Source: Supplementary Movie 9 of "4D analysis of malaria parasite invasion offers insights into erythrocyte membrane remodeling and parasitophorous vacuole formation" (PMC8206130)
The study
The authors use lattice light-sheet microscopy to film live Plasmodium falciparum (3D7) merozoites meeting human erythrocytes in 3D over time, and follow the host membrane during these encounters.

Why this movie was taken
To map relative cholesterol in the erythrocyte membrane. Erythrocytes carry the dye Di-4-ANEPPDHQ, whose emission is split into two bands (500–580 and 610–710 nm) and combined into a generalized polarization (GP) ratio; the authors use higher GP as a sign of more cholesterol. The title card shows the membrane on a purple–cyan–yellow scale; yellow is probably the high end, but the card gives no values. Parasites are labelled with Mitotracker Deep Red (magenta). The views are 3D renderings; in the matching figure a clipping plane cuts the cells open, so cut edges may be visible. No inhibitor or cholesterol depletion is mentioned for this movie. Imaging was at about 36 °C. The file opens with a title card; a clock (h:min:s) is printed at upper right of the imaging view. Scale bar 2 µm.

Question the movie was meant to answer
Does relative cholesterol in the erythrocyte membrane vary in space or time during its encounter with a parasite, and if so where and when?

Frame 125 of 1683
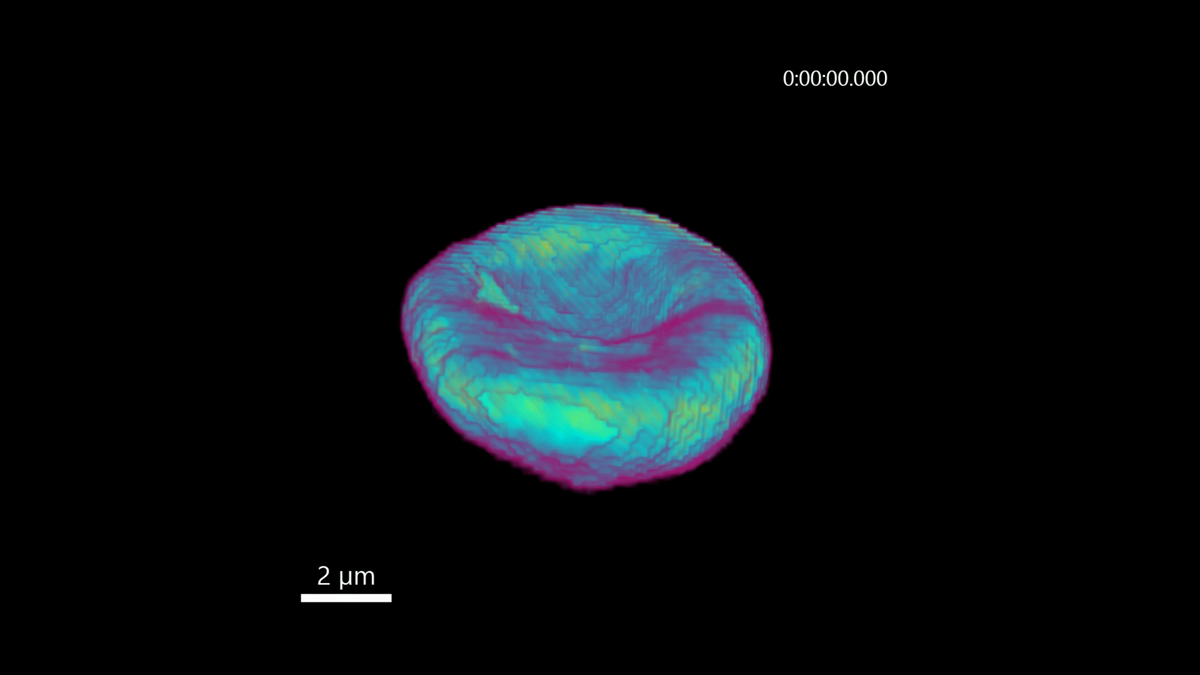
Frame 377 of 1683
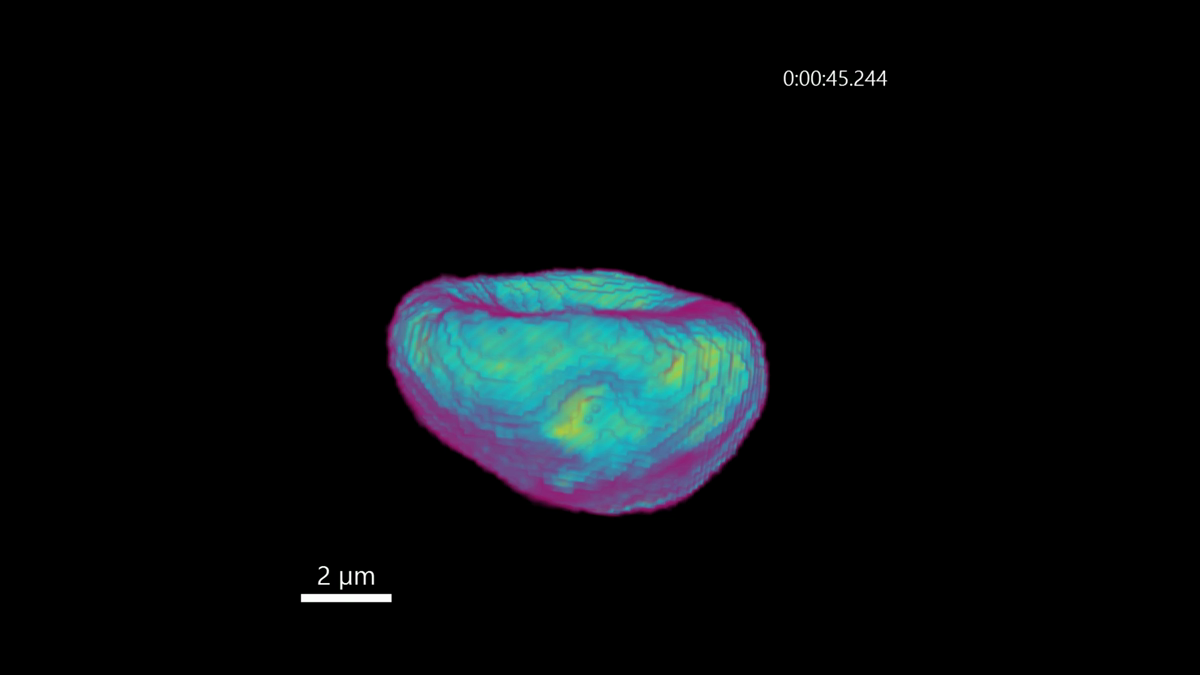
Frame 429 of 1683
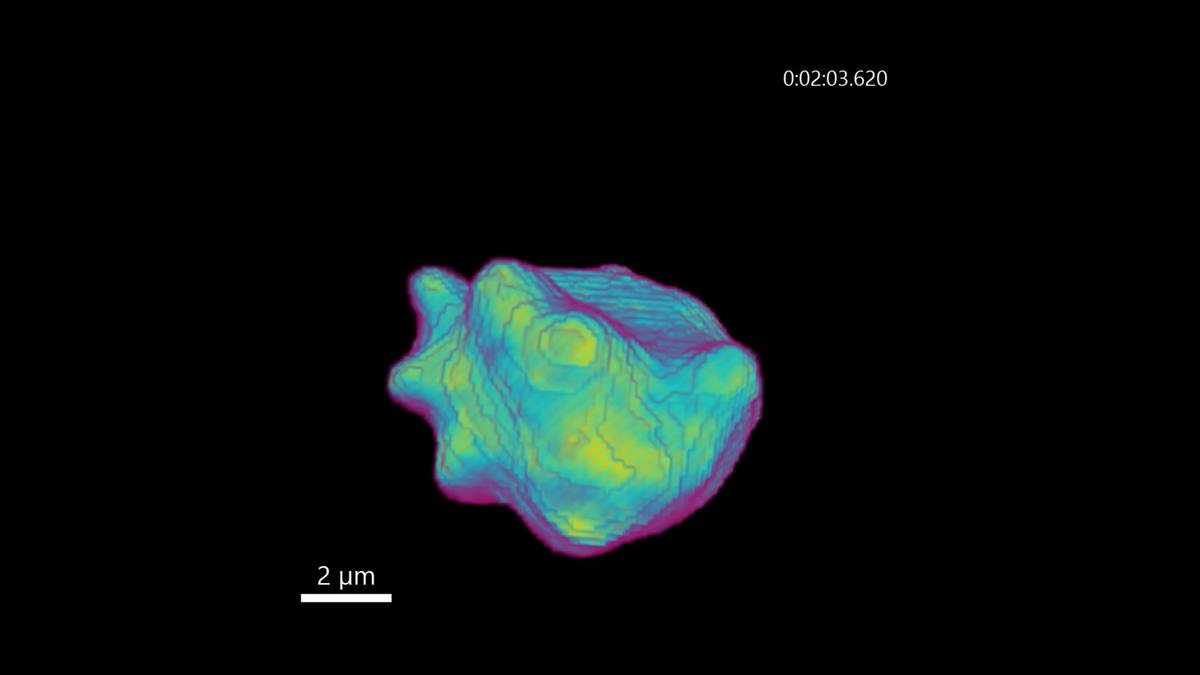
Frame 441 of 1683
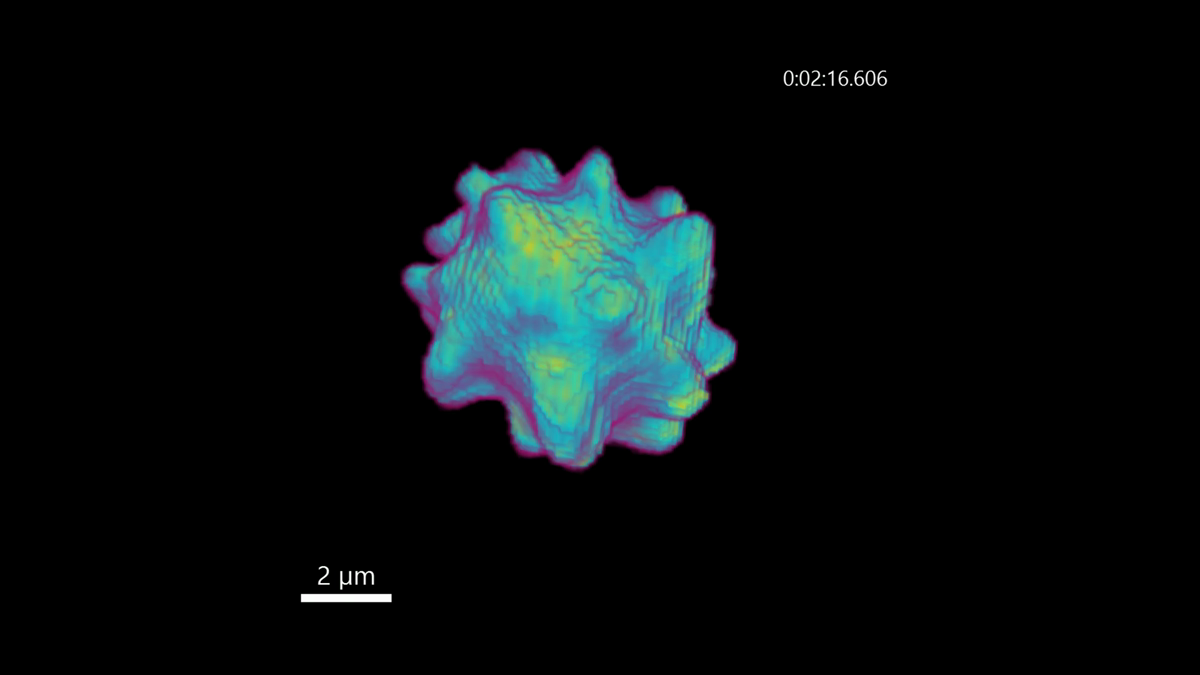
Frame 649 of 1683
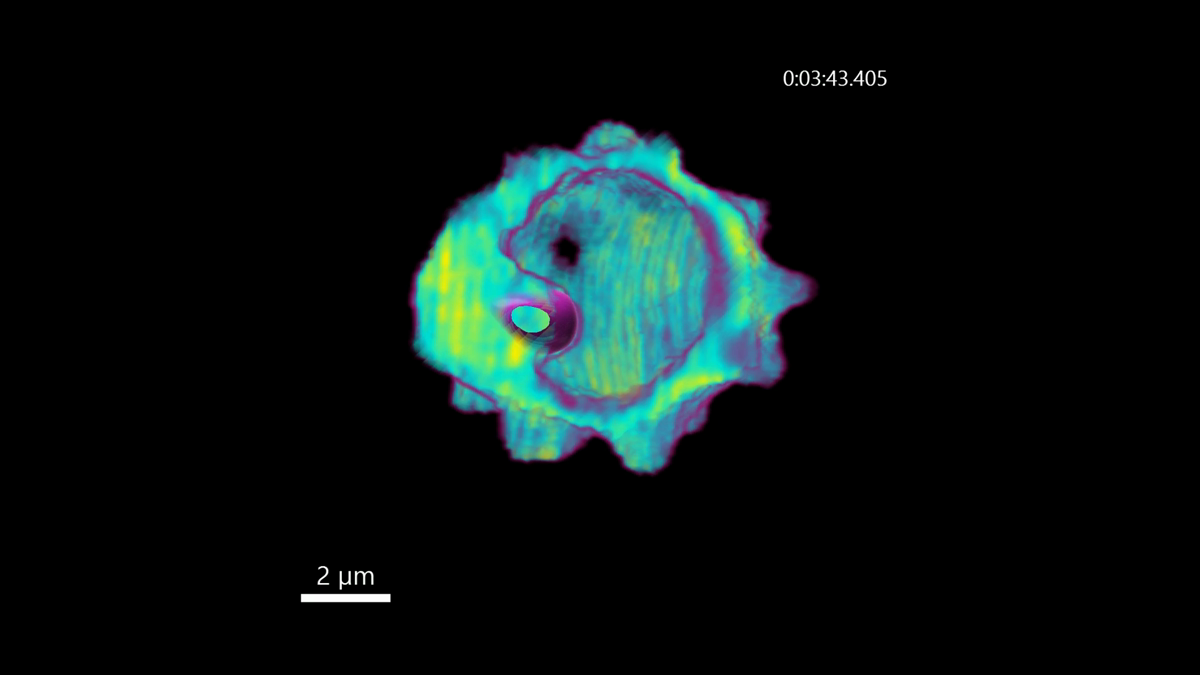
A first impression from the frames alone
The persistently high-GP, spicule-free flank may be a face that was bright and cut by the volume edge before the parasite arrived. At clock zero the outer rim already carries a flat, sharply bordered high-GP patch. At 0:18 the Mitotracker body sits beside it and shows its own flat cut. From 2:18 to 7:56 the flank holding the parasite has a straight, striated outer edge and the highest GP; turned outward, it is the only broad face without spicules. One explanation is biological: the merozoite entered where ordered lipid already lay, and that area then resisted crenation. The other is that this side repeatedly meets the edge of the imaged volume, which would flatten it, hide spicules and expose interior voxels. The shared features are seen; continuity of the face through crenation is inferred. This bears directly on the main claim.

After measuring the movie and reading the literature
Early bright patch is a cut; late unproven
In the one red cell examined, the flat bright patch seen before the parasite arrives is where the imaged volume slices through the cell, while the smooth bright face seen at the end looks mostly like intact outer membrane and cannot be traced back to that patch.

Did the merozoite enter a region already rich in ordered lipid, which then resisted crenation, or was that side merely cut by the volume edge? Three needed tests could not be run: raw volume boundaries, tracking the face through crenation, and viewing the far side afterwards. The late edge fringe was measured only at about 2:24. Everything below concerns one cell.

Before contact, the front rim carries a sharply outlined bright patch about 2.3 µm wide. In 4 of 4 edge-on frames it is a ruler-straight end (residual 0.3-0.5 px) without the purple rim of natural outlines (1.1-1.25 px). Its unshaded brightness resembles the authors' own clipping plane. It comes and goes and is absent in the later views at 0:42. This is a cut, not a membrane domain.

After crenation, the flank near the parasite is the brightest of three zones measured, rising from 0.63 to 0.78 on a colour proxy while centre and right rise by 0.03. Smaller bright patches occur on the right too. At 2:24 its edge has the fringe and roughness of natural membrane; at both times neighbouring bumps protrude 0.2-0.3 µm beyond it. Facing outward, it shows almost no cut signature.

Some measurements point the other way. At 7:56 a 0.8 µm stretch of this edge is almost perfectly straight, and the cut signature at frame 967 (0.11%) equals that of the small true cut at 0:38. The signature also vanishes when a cut faces away. A small graze therefore remains possible; I put the face as mostly uncut at about 80%.

The biological link is weak. Before contact, another side of the cell was brighter. Appearance changes abruptly between frames 430 and 439, and the front at about 2:18 carries a central spicule. The final face has low bumps. That it is the only smooth face is untested.

The cause of the high GP is untested. GP data were cropped and not deconvolved, so blending with the vacuole, drift and real membrane change all remain. Fig. 5a shows the late bright area, offset from the arrow, without comment in the passages read; Fig. 5b pools host membrane. The paper's comparison over eight events is not overturned. None of three other movies opened carries GP. The decisive check is raw GP well inside the volume with the entry site tracked.

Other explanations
A. The late flank is also cut by the volume edge. For: straight striated edge, 0.8 µm almost ruler-straight at 7:56, and 0.11% cut fill at frame 967. It appears to face the slice direction, as the early cut did (inference). Against: fringe and roughness at 2:24, bumps beyond the edge, almost no fill facing out. A graze of bump tips is not excluded. About 15%.
B. The merozoite entered a pre-existing ordered area that then resisted crenation. For: ring around the cut 0.37 against cell median 0.25; a bright rim band in Fig. 5a row i. Against: another side was brighter before contact, part of the patch contrast is the cut, continuity is lost. About 8%.
C. Blending with the vacuole or a thick oblique wall. For: thick bright wall beside the parasite in the clipped view; no deconvolution. Against: 11 µm² is much larger than a merozoite (general knowledge). About 35% as a contributor; untested.
D. Drift of dye or bleaching. For: whole-cell proxy median 0.26 to 0.40, across differing views; Fig. 5b host trace rises slightly. Against: flank rises 0.15, centre and right 0.03. About 25% as a contributor; untested. C and D can both hold.

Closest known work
Nearest opened: PMC8206130 (source). Same experiment; reports GP rise at the parasite-associated membrane and shows the bright smooth face without comment in the passages read. What is left beyond it: the identification of the early patch as a cut, which is a reading note on the movie, not new biology.
PMC5802044 (opened, passages): di-4-ANEPPDHQ GP is sensitive to cholesterol and differs from laurdan; several factors affect the spectra. No invasion.
Not opened, abstracts only: PMC13112443 (dye GP varies with sterol type); PMC4058088 (cholesterol falls inwards in infected cells); PMC7026401 (label-free cholesterol imaging during and after invasion); PMC8655059 (erythrocyte microdomains contain invasion proteins).

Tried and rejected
Tested the late flank for a cut by straightness, fringe and bright fill. Straightness and fringe were validated on the early cut, fill on the clipping plane. Result mostly negative, with the exceptions stated. Fill on Example 2 (1-7%) was not interpreted: that view is clipped and truly bright. Two clock crops missed the text and were redone. Raw GP cannot be recovered from shaded colour. Roughness was compared over unequal edge lengths.

